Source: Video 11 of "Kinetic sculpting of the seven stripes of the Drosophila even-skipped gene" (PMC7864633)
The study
The authors film transcription of eve, a patterning gene controlled by several separate enhancers, in single nuclei of living Drosophila melanogaster embryos, and develop tools to describe transcriptional bursting over space and time.

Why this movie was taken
It is one of 11 datasets used for the analysis, each covering part of the eve expression region. The embryo carries a BAC with the eve regulatory DNA, its coding region replaced by MS2 stem loops and the yellow gene. No other treatment. Red: histone-RFP, marking nuclei/chromatin. Green: MCP-GFP, which binds MS2 RNA; bright puncta are nascent transcripts at the transgene, and unbound protein may give diffuse green. Single panel, maximum projection of 21 confocal planes 0.5 µm apart, 63x objective, field about 203 x 51 µm along the anterior-posterior axis; which end is anterior is not labelled. One stack every 16.8 s. The printed clock gives minutes in nuclear cycle 14 (nc14), 0.00 to 49.88. Scale bar 10 µm.

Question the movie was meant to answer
When and in which nuclei is the eve reporter transcribed during nc14, and how does this vary over space and time?

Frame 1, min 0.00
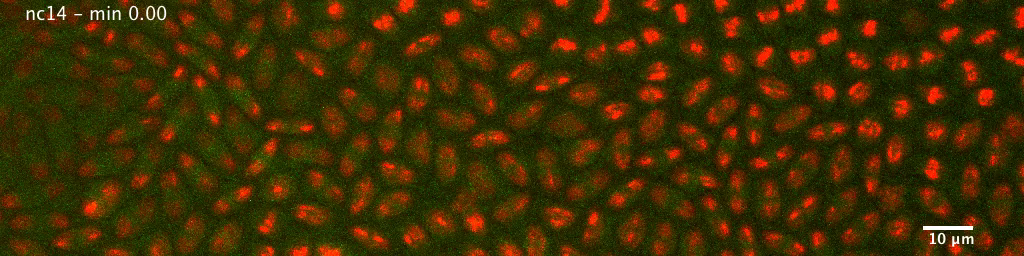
The embryo is a syncytium: thousands of nuclei lie in one shared layer of cytoplasm just beneath its surface, and they are finishing their thirteenth and last synchronous division. In the long interphase that follows, other work shows that maternal and gap transcription factors act through separate eve enhancers to produce seven stripes, while membranes grow inward to enclose each nucleus in a cell. Here, polymerases transcribing the eve reporter would carry MS2 loops that gather MCP-GFP into a spot at the gene, so each spot reports nascent RNA, not Eve protein. The experiment asks which nuclei fire, when, and in what bursts.

Right now the nuclei are still leaving mitosis, and not all at the same step. Near the scale-bar end, histone-RFP marks many compact, bright chromosome masses, some apparently still before or in anaphase. In the middle, close-set pairs of daughter chromatin are separating and loosening, and toward the opposite end the chromatin is dimmer and more diffuse. This gradient fits a mitotic wave travelling toward the scale-bar end, although embryo curvature may add to the dimness. No convincing MCP-GFP spots are visible, only diffuse signal, as expected when condensed chromosomes keep polymerase from transcribing.

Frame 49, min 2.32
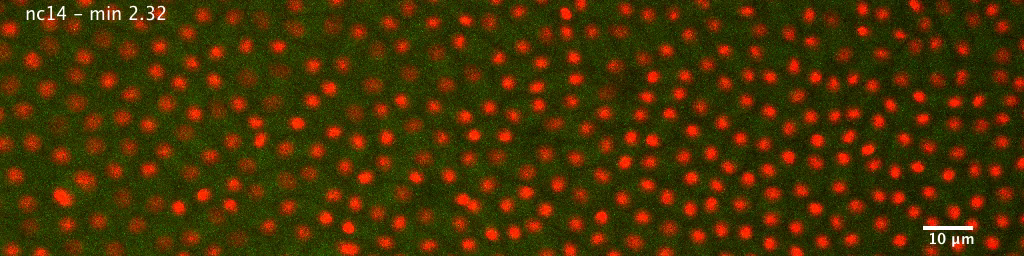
The embryo has completed its thirteenth nuclear division, and the whole field has entered nc14. The mitotic wave reached the scale-bar end within about a minute: chromosome plates there split into sister masses that moved apart and rounded up, after the middle had done so. The paired daughters have since become small, round, more numerous and fairly evenly spaced nuclei. Microtubules and actin at the cortex probably push neighbours apart, as known from other work.

Histone-RFP faded across the field and then returned abruptly; that probably reflects nuclei leaving the imaged depth and a refocus, not chromatin change, so the earlier dimness at the far end was probably partly depth too. Nuclei there still look somewhat larger and more diffuse, consistent with their having exited mitosis first.

No convincing MCP-GFP spots have appeared. The eve reporter is probably still silent while chromatin decondenses, nuclear envelopes re-form and transcription factors return, although initial transcripts with few loops would be undetectable.

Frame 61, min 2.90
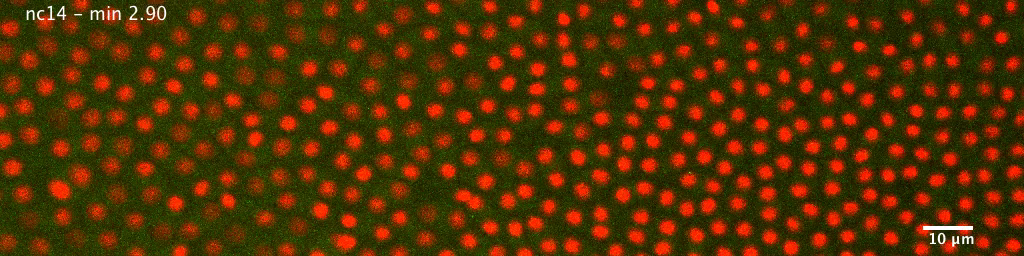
The new nc14 nuclei are settling into interphase. Over about 35 seconds their histone-RFP profiles widen by roughly 0.3 µm, to about 2.4–2.7 µm across, and become rounder and more evenly bright; near the scale-bar end, several had still been oval or grainy. This fits chromatin decondensing and re-formed envelopes swelling by nuclear import, although more nuclei lying within the imaged depth could add to the brightness.

The nuclei also move as a sheet: those nearest the scale-bar end shift together by about 2 µm, partly toward the middle of the field, while keeping their neighbours. Such shared motion suggests flow of the common cytoplasm, probably relaxation after division, though whole-embryo drift may contribute.

One nucleus toward the opposite end stays larger and brighter than its neighbours, possibly daughters that failed to separate.

The first eve reporter gene has probably just started. One nucleus between the middle and the scale-bar end shows a faint MCP-GFP spot at its edge at 2.61 that is clearer at 2.90. The rest of the field shows no persistent spots, so detectable transcription has not resumed where nuclei left mitosis first.

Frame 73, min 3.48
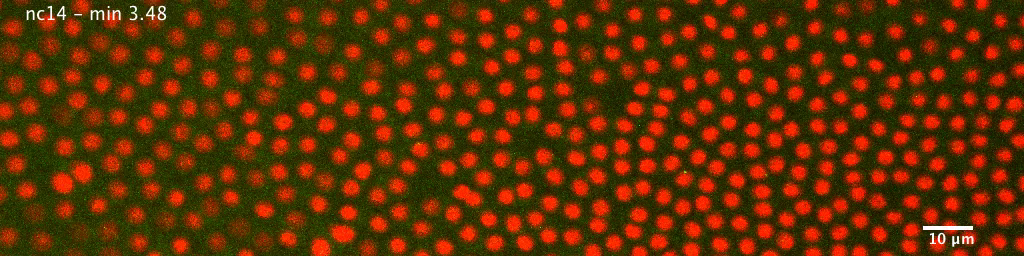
A very few eve reporter genes are now transcribing. The nucleus between the middle and the scale-bar end that already carried a faint spot at 2.90 now holds a clear one near its edge, and the spot moves with that nucleus, so loop-bearing RNA is accumulating at one locus rather than noise flickering. Newer spots, seen only now, mark a mid-field nucleus and one nearer the scale-bar end. These scattered early spots form no stripe, and they suggest polymerases have started at individual loci while most nuclei remain undetectable.

Histone-RFP profiles continue to widen and brighten, consistent with nuclear import and chromatin decondensation, although a shift in imaging depth may add brightness.

The nuclear sheet also deforms: nuclei near the scale-bar end move about 2–3 µm, partly toward the middle, while the opposite end barely moves. This uneven motion argues against simple whole-embryo translation and favours flow of the shared cytoplasm, although rotation could contribute.

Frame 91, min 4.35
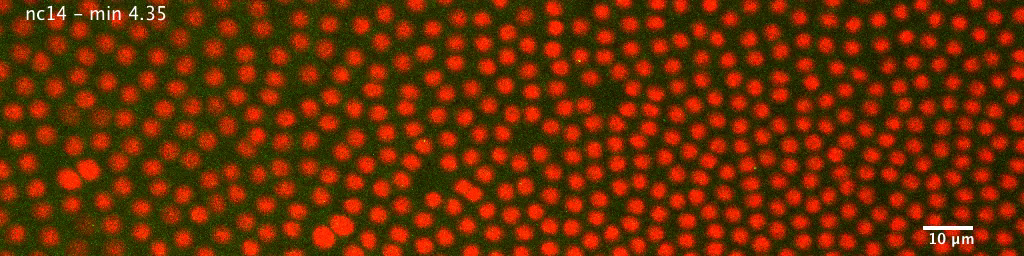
A few eve reporter genes are now holding detectable transcription, while the first has already stopped. The locus between mid-field and the scale-bar end that was clear at 3.48 fades by 4.06 and is gone at 4.35, so its first burst lasted little more than a minute, or it left the imaged depth. The two newer spots of 3.48, one at mid-field and one nearer the scale-bar end, stay with their nuclei, and a third mid-field nucleus has gained a spot since 3.77 and kept it. Newly recruited polymerases are probably accumulating loop-bearing RNA there. Active nuclei remain scattered, with no stripe.

The sheet keeps contracting toward the middle: scale-bar-end nuclei move about 3 µm, slowing late in the interval, while opposite-end nuclei move about 1 µm the other way. Such convergence supports flow of the shared cytoplasm, probably settling after division.

Nuclei toward the opposite end look fuller, consistent with continued import, although depth may contribute. Two pairs of oversized nuclei now stand out there, better explained as daughters of nuclei already carrying extra chromosomes than by my earlier idea of failed separation; a two-lobed mid-field nucleus fits that failure better.

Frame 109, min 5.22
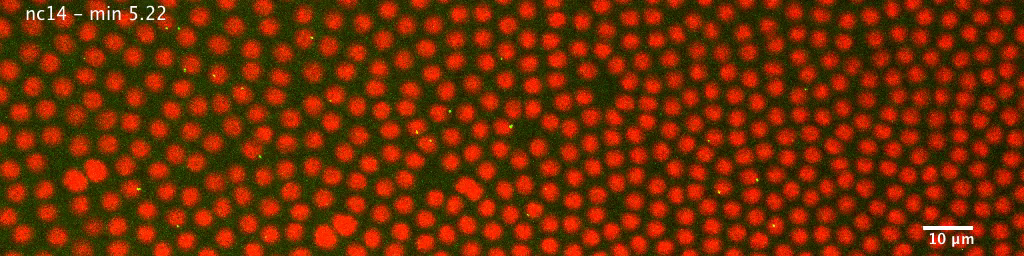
The embryo is now switching on eve reporter genes in many nuclei, rather than in isolated ones. Convincing MCP-GFP spots rise from about three to seven at 4.64, fourteen at 4.93 and roughly twenty at 5.22. A nucleus beside an oversized pair shows the likely process: its spot is barely detectable at 4.64, clear at 4.93 and brighter at 5.22, as expected if successive polymerases load and add loop-bearing RNA. Activation is not uniformly lasting, because one spot just past mid-field that had held at 4.35 fades by 4.93, perhaps a brief first burst or a locus leaving the imaged depth.

Active nuclei extend from mid-field toward the end that left mitosis first, with fewer toward the scale-bar end. Earlier mitotic exit could explain this bias, but regional enhancer input could too; no stripe is visible yet.

Nuclei continue to widen, consistent with import and chromatin decondensation. Mid-field nuclei barely move, while those at the early-exiting end drift about 1 µm toward the middle, so the flow is weakening there.

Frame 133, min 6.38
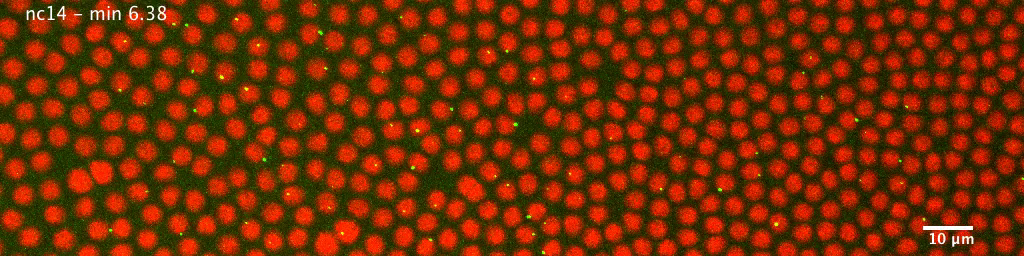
The embryo is recruiting eve reporter genes across the whole field: clear MCP-GFP spots roughly triple, from about 20 to about 70. A nucleus just past mid-field shows how fast a locus turns on: nothing detectable at 5.51, a faint spot at 5.80, a bright one at 6.09 that holds at 6.38, which fits a convoy of polymerases loading within tens of seconds. Its neighbour becomes faintly active about 20–40 seconds later, while most nuclei around them stay silent, so activation is not synchronized even between nuclei that probably share similar factor levels. The spot beside the oversized pair has dimmed since 5.22, probably reflecting reduced loading, although depth could contribute.

Nuclei toward the scale-bar end now join in, as expected if later mitotic exit delayed them, though they remain sparser, so regional input may matter too. No stripe is resolved. One oversized nucleus has gained a spot, so its enlarged genome is probably transcriptionally competent. Nuclei keep swelling. Those at the early-exiting end still drift about 1 µm toward the middle, while those at the scale-bar end slide 2–3 µm across the axis, as the sheet stops converging and begins to spread.

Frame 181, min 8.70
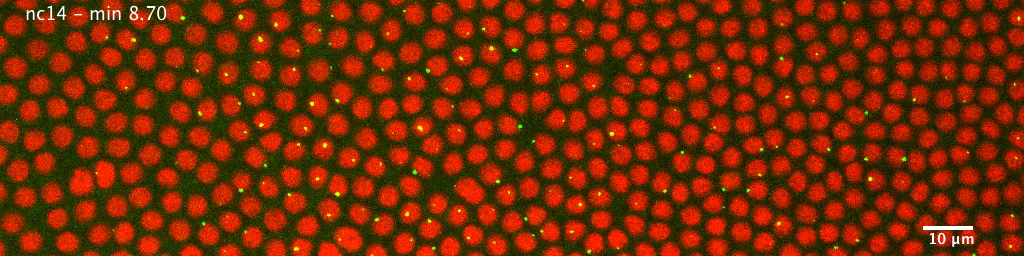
The embryo is still recruiting eve reporter genes, but nuclei that have switched on now tend to stay on. Clear MCP-GFP spots double again, to about 140 among roughly 400 nuclei, most densely between mid-field and the early-exiting end. Within one patch there, three nuclei gain spots between 6.38 and 6.96 and brighten by 7.54. Another becomes faintly active at 7.83 and clear by 8.70. Most of these spots persist, as expected if polymerases keep loading through one long burst or closely spaced bursts. Activity is not uniform: one weak spot present at 6.38 is lost by 8.12, and some neighbours remain silent.

The outermost nuclei at the early-exiting end remain almost entirely without spots, although they were among the first out of mitosis. This weakens exit timing as the main explanation for the spatial bias and favours regional enhancer input, although embryo curvature may hide some loci. Active nuclei now form a broad zone, not a resolved stripe.

The nuclear sheet slows to less than 1 µm of drift near the early-exiting end and mid-field, but scale-bar-end nuclei still move about 2 µm, turning outward as the sheet spreads crosswise by about 5%.

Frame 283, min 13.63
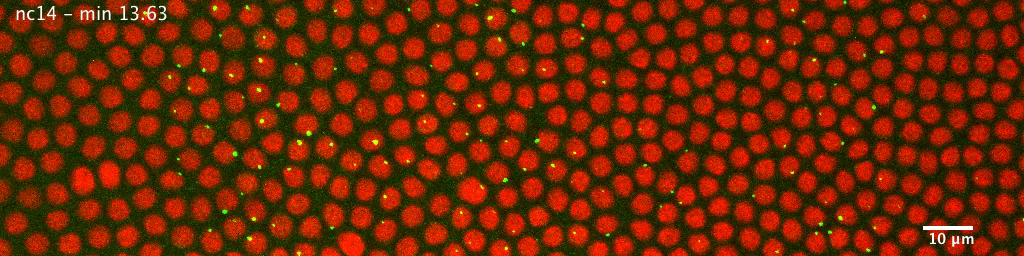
The embryo is moving from recruiting eve reporter genes to switching many off, and activity is becoming regional. Near the scale-bar end, MCP-GFP spots are bright but transient: one locus fades between 8.70 and 11.02, while another is bright from 10.15 to 11.89, weak at 12.76 and undetectable at 13.63. The outermost nuclei there are now almost silent. Polymerase loading probably stops first, and the signal fades as polymerases already on the gene finish. My earlier impression that active nuclei stay on therefore does not hold there.

Activity persists, with some very bright spots, in a group between mid-field and the early-exiting end; smaller groups remain near mid-field and short of the scale-bar end, with sparser nuclei between. This uneven loss may foreshadow stripes as activators wane and gap repressors begin silencing eve enhancers, but no boundaries are resolved.

Scale-bar-end nuclei drift about 2 µm outward, mostly after 10.15, partly reversing the earlier convergence, while mid-field nuclei hardly move.

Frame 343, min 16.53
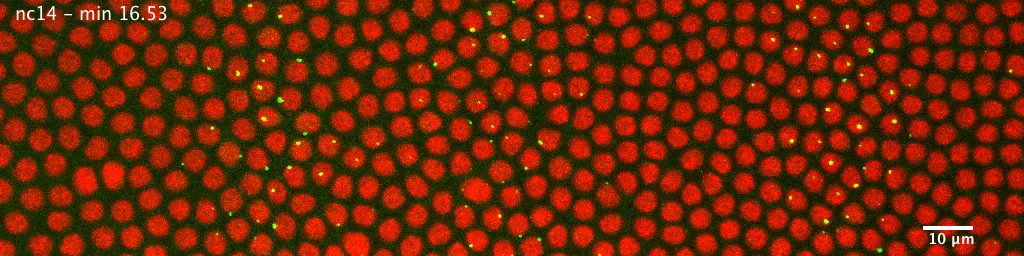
The embryo is now sorting eve reporter activity into bands by silencing some nuclei while switching on others. MCP-GFP spots concentrate in three coarse groups: one between the early-exiting end and mid-field, one near mid-field, and one short of the scale-bar end. Nuclei between the latter two are almost silent, and the first group has lost many spots along its outer side.

The group near the scale-bar end is gaining activity. At its outer edge, one locus brightens by about 15.08 and holds, and a nearby one goes from barely detectable at 15.08 to clear by 15.95. Just outside, a weak spot in a more distal nucleus disappears by 14.50. Such neighbouring gains and losses fit position-dependent enhancer control, with activators sustaining bursts inside bands and gap repressors probably preventing new loading between them. These may be early stripes, though their edges remain ragged.

Nuclei near the scale-bar end drift another 2 µm outward; those elsewhere shift about 1 µm the same way, so whole-embryo drift may contribute.

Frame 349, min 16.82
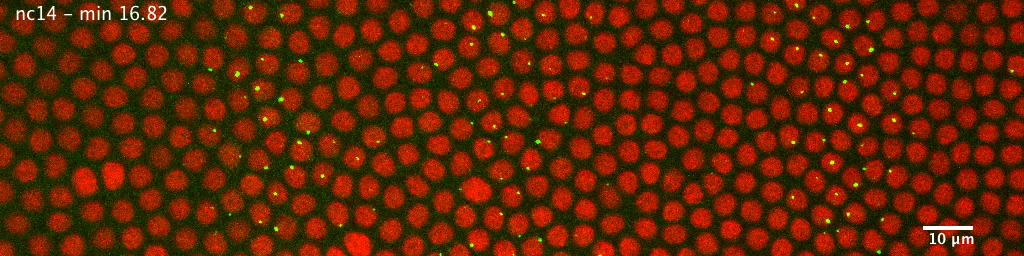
The embryo keeps its coarse pattern of eve reporter activity over this single 17-second step: the same three groups of nuclei carry MCP-GFP spots, and the nuclei between the middle group and the group near the scale-bar end stay almost silent. This stability is expected, because in other work polymerases take roughly two minutes to transcribe and leave this type of reporter. Even if loading stopped abruptly, most nascent RNA would remain at the locus for now, so enhancer-driven changes should emerge over minutes.

Histone-RFP dims in one step in nuclei across the whole field, by about 14–21% and slightly more at the early-exiting end, while nuclear size and arrangement hardly change and MCP-GFP spots do not dim. Chromatin would not change everywhere within 17 seconds, so this probably reflects a shift in imaging depth or settings rather than remodelling; chromatin brightness should not be compared across this step. The outermost nuclei at the early-exiting end still show no convincing spots.

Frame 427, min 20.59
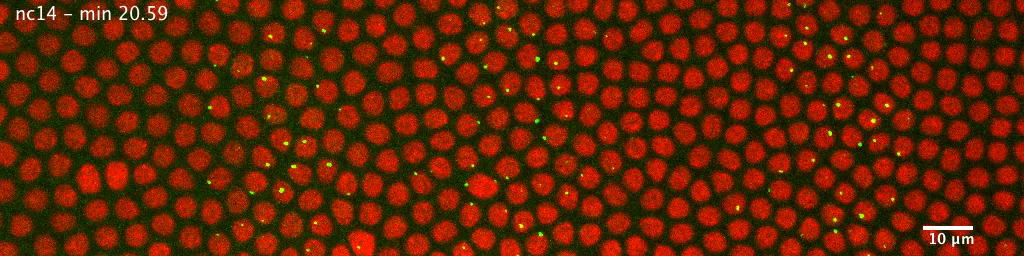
The embryo holds its three bands of eve reporter activity while individual genes inside them switch on and off independently. At the outer edge of the band near the scale-bar end, neighbouring nuclei burst out of step. One locus, barely detectable at 16.82, is clear by 17.98 and strong from 18.56 to 19.72. The nucleus just above it stays bright until 19.72, then nearly goes dark by 20.59, while the one just below loses its spot by 18.56. Even one nucleus can do this: the enlarged mid-field nucleus formed by two fused lobes carries a spot at each side, and while one stays on from 16.82 to 20.59 the other brightens by about 18 and then nearly fades. Loci in one nucleus share the same factors, so promoters probably switch randomly between loading and non-loading states, with enhancers biasing how often. Such flicker makes the local gains and losses noted at 16.53 weaker evidence of boundary sharpening than I implied.

Most nuclei between the middle and scale-bar-end bands stay silent, as do the outermost ones, suggesting sustained repression or missing activation. Histone-RFP partly recovers across the field, supporting the depth explanation. Nuclei drift about 1–2.5 µm toward the scale-bar end.

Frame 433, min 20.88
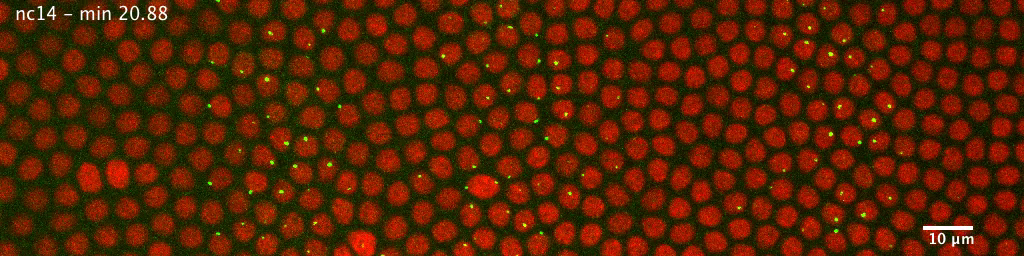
The embryo keeps its three bands of eve reporter activity over this 17-second step. Most MCP-GFP spots, including the bright ones in the band near the scale-bar end, stay with the same nuclei. The nuclei between that band and the middle one remain mostly silent, as do the outermost nuclei at the early-exiting end. A few weak spots differ, but one step cannot separate a promoter switching from noise, since RNA already on the gene should outlast a stop in loading by minutes.

Histone-RFP again drops in a single step across the whole field, by about 14–19% and slightly more at the early-exiting end, while nuclear size and spacing hardly change and the MCP-GFP spots keep their brightness. The signal fell at 16.82, recovered slowly by 20.59 and now falls again everywhere at once, so a change in imaging depth or settings explains it better than chromatin remodelling. The outermost nuclei at the early-exiting end also lacked convincing spots when their chromatin was brighter, so the dimming does not explain their silence.

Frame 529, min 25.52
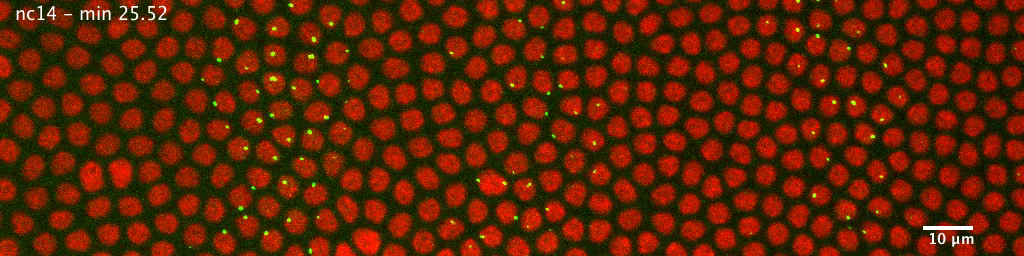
The embryo is regulating its three bands of eve reporter activity differently. The band nearest the early-exiting end strengthens: more nuclei carry bright MCP-GFP spots, now in a denser strip with quiet nuclei on both sides. Depth alone is unlikely to explain this, because spots there were already bright around 22.33, when histone-RFP was still dim. Meanwhile, activity thins in the middle band and the one near the scale-bar end. This divergence fits separate enhancers giving each stripe its own promoter activity.

At the scale-bar-end band's outer edge, one weak locus goes dark by 22.33 and another, bright until 21.46, fades by about 23.20; neither clearly returns. Their neighbour dims, nearly vanishes at 23.78, then fires again. Repression may be trimming this edge, but a long pause between bursts would look similar.

Nuclei at the scale-bar end drift 2–3 µm outward, and mid-field nuclei about 2 µm, while the oversized pair barely moves, so the sheet stretches rather than simply drifting whole.

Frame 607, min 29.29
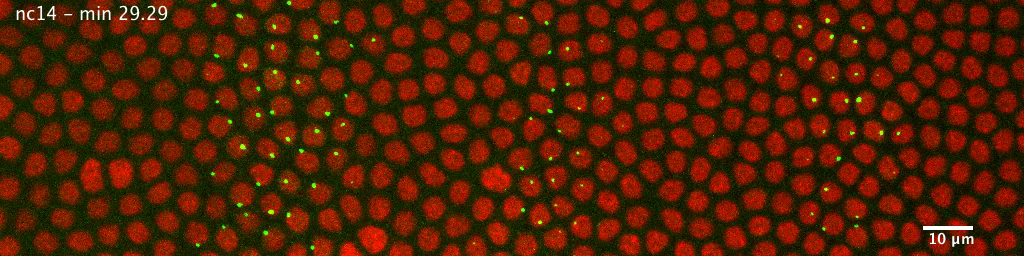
The embryo is concentrating eve reporter activity into narrower bands, while individual genes inside them still burst independently. The middle band gains MCP-GFP spots along its core but loses most stragglers on its early-exiting side, so it now forms a tighter strip. Nuclei there drift only about 1 µm, too little to explain the narrowing; local repression probably combines with stronger enhancer drive in the core. The band nearest the early-exiting end remains dense and bright even though histone-RFP dims around it, again probably because of depth.

At the outer edge of the scale-bar-end band, one nucleus is silent through 27.84, becomes weakly active at 28.42 and is bright by 29.29. A nearby locus, bright at 26.68, fades out by 28.42, consistent with polymerases finishing after loading stops. This late firing, and a spot count that no longer falls, weakens my idea that repression was steadily trimming this edge; pauses between bursts may explain much of that loss. Brief, weak flashes farther out do not last, so nuclei there rarely sustain loading.

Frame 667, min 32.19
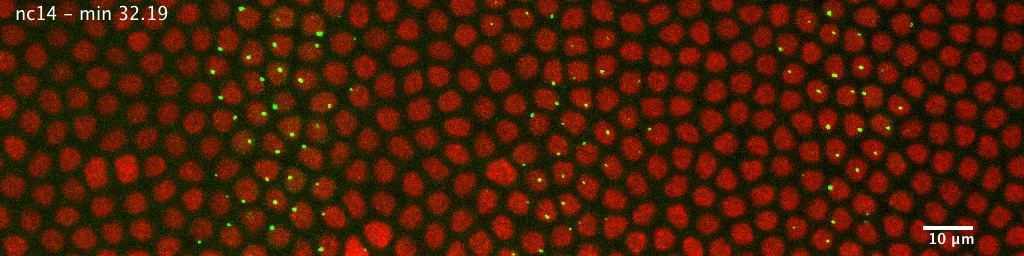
The embryo keeps its three bands of eve reporter activity, while promoters at their edges continue to switch individually. At the outer edge of the scale-bar-end band, a nucleus, probably the late-firing one from 29.29, stays active through 31.03, weakens by 31.61 and is barely detectable at 32.19. The nucleus just above it, silent through 31.03, fires by 31.61 and brightens. This handover, with no sign of coordination, fits independent bursts of a few minutes, and a fade this quick fits polymerases running off once loading stops. The nuclei beyond them remain silent, so the zone permitting sustained activity has not clearly spread.

The middle band stays narrow, but a nucleus just outside its side facing the scale-bar end gains a weak spot by 31.61 and keeps it. That could be a stray burst or the start of a band shift; one locus cannot decide.

The early-exiting-end band stays dense and bright despite another, probably depth-related, histone-RFP dip. The oversized pair now drifts about 1 µm with the sheet, suggesting more whole-field movement than before.

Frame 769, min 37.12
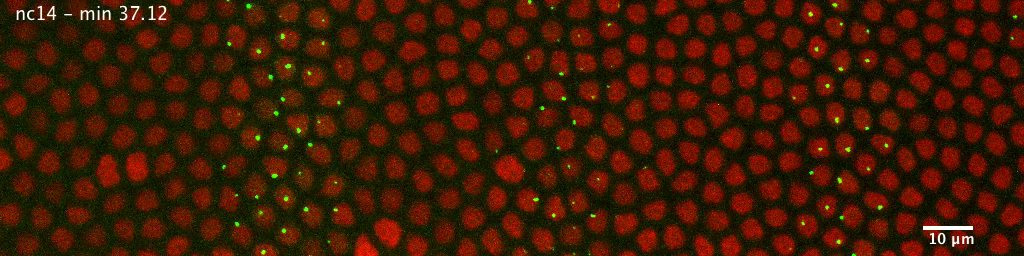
The embryo keeps its three bands of eve reporter activity while promoters within them stop and restart. In the middle band, one locus peaks around 33.64, dims steadily and is gone by 37.12, although its nucleus stays visible; a decline over about three minutes fits polymerases running off after loading stops. Two loci nearer the band's core instead dim around 35.38 and then rebrighten, as expected if each promoter resumes loading before the gene empties.

The weak spot outside the side facing the scale-bar end is gone, favouring a stray burst over a band shift there. On the opposite side, a formerly quiet nucleus holds a weak spot from 36.25. The early-exiting-end band loses spots on both flanks, and the scale-bar-end band loses about eight along its outer edge, possibly through repression tightening those borders, though pauses remain possible.

At the extreme scale-bar edge of the field, silent since about 28 min, two nuclei switch on from about 34 and hold strong spots. They lie about 36 µm beyond the third band, and nuclei there drift outward, so this is new activity, probably the margin of a fourth stripe.

The oversized nuclei and all three bands move about 2 µm together toward the scale-bar end, now favouring whole-field drift over stretching.

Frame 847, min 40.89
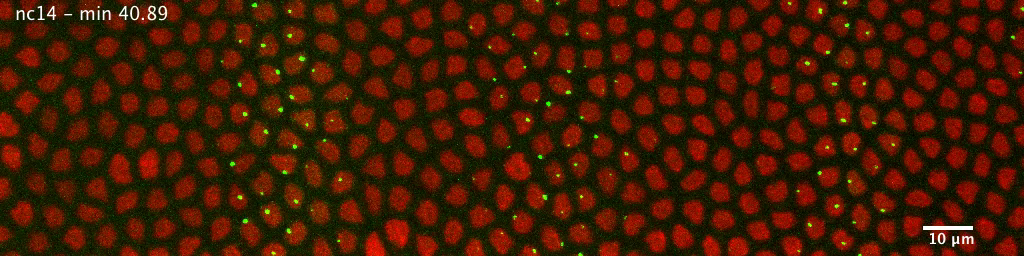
The embryo is recruiting nuclei to the middle band of eve reporter activity, on its side facing the early-exiting end. The weak spot noted there from 36.25 was followed by others: a few quiet nuclei carry spots by about 38.3, more join by 39.44, and about nine newly active nuclei remain on at 40.89, while about four on the opposite flank shut off. The nuclei drift about 2 µm the opposite way, toward the scale-bar end, so this is new promoter activity rather than movement. My earlier idea that local repression had trimmed this side therefore describes at most a temporary state. In other work, gap-gene domains and the pair-rule stripes they position shift anteriorly across nuclei during nc14 [PMC5633203], which could explain recruitment on one flank and loss on the other, although a late enhancer may be adding input. The other two bands largely hold.

Nuclei at the early-exiting end, mostly round at 37.12, gradually become angular, some almost triangular. In other work, nuclei elongate and their envelopes wrinkle during cellularization as lamina proteins accumulate and microtubules press on them, probably the cause here. They still show no convincing spots.

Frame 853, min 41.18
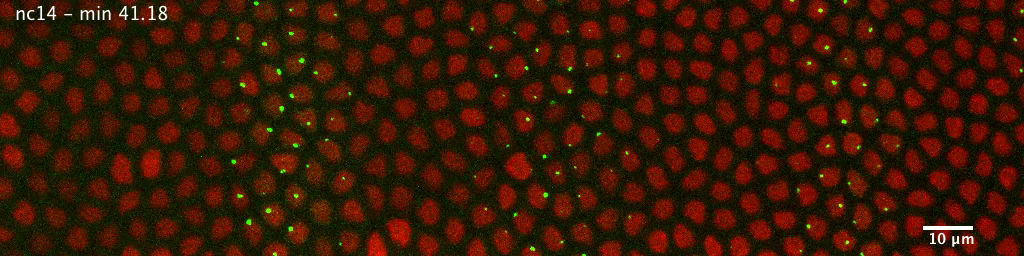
The embryo keeps its three bands of eve reporter activity over this 17-second step, and several nuclei recently recruited on the middle band's early-exiting side still carry MCP-GFP spots. Their persistence modestly supports real promoter activity, although one step cannot show whether the band is shifting.

Nuclei within the bands, above all the one nearest the early-exiting end, now also hold more diffuse MCP-GFP than the silent nuclei between them, and the nuclei with the strongest spots over the past quarter hour hold most. Released loop-bearing RNA retained in the nucleus is the likely cause, so this haze would record recent output where spots report current loading; blur from the spots may add a little.

At the outer edge of the scale-bar-end band, one locus moves about 0.7 µm relative to its nucleus, toward the nuclear edge, and its spot dims. Chromatin motion explains the displacement better than the sheet's drift of about 0.2 µm. The dimming is too brief to mean that its promoter has shut off.

The silent nuclei beyond that edge are also angular, one nearly triangular, so nuclear reshaping is not confined to the early-exiting end, as a field-wide effect of cellularization would predict. Histone-RFP drops in one step across the whole field, by about 11–19%, again probably from depth or settings.

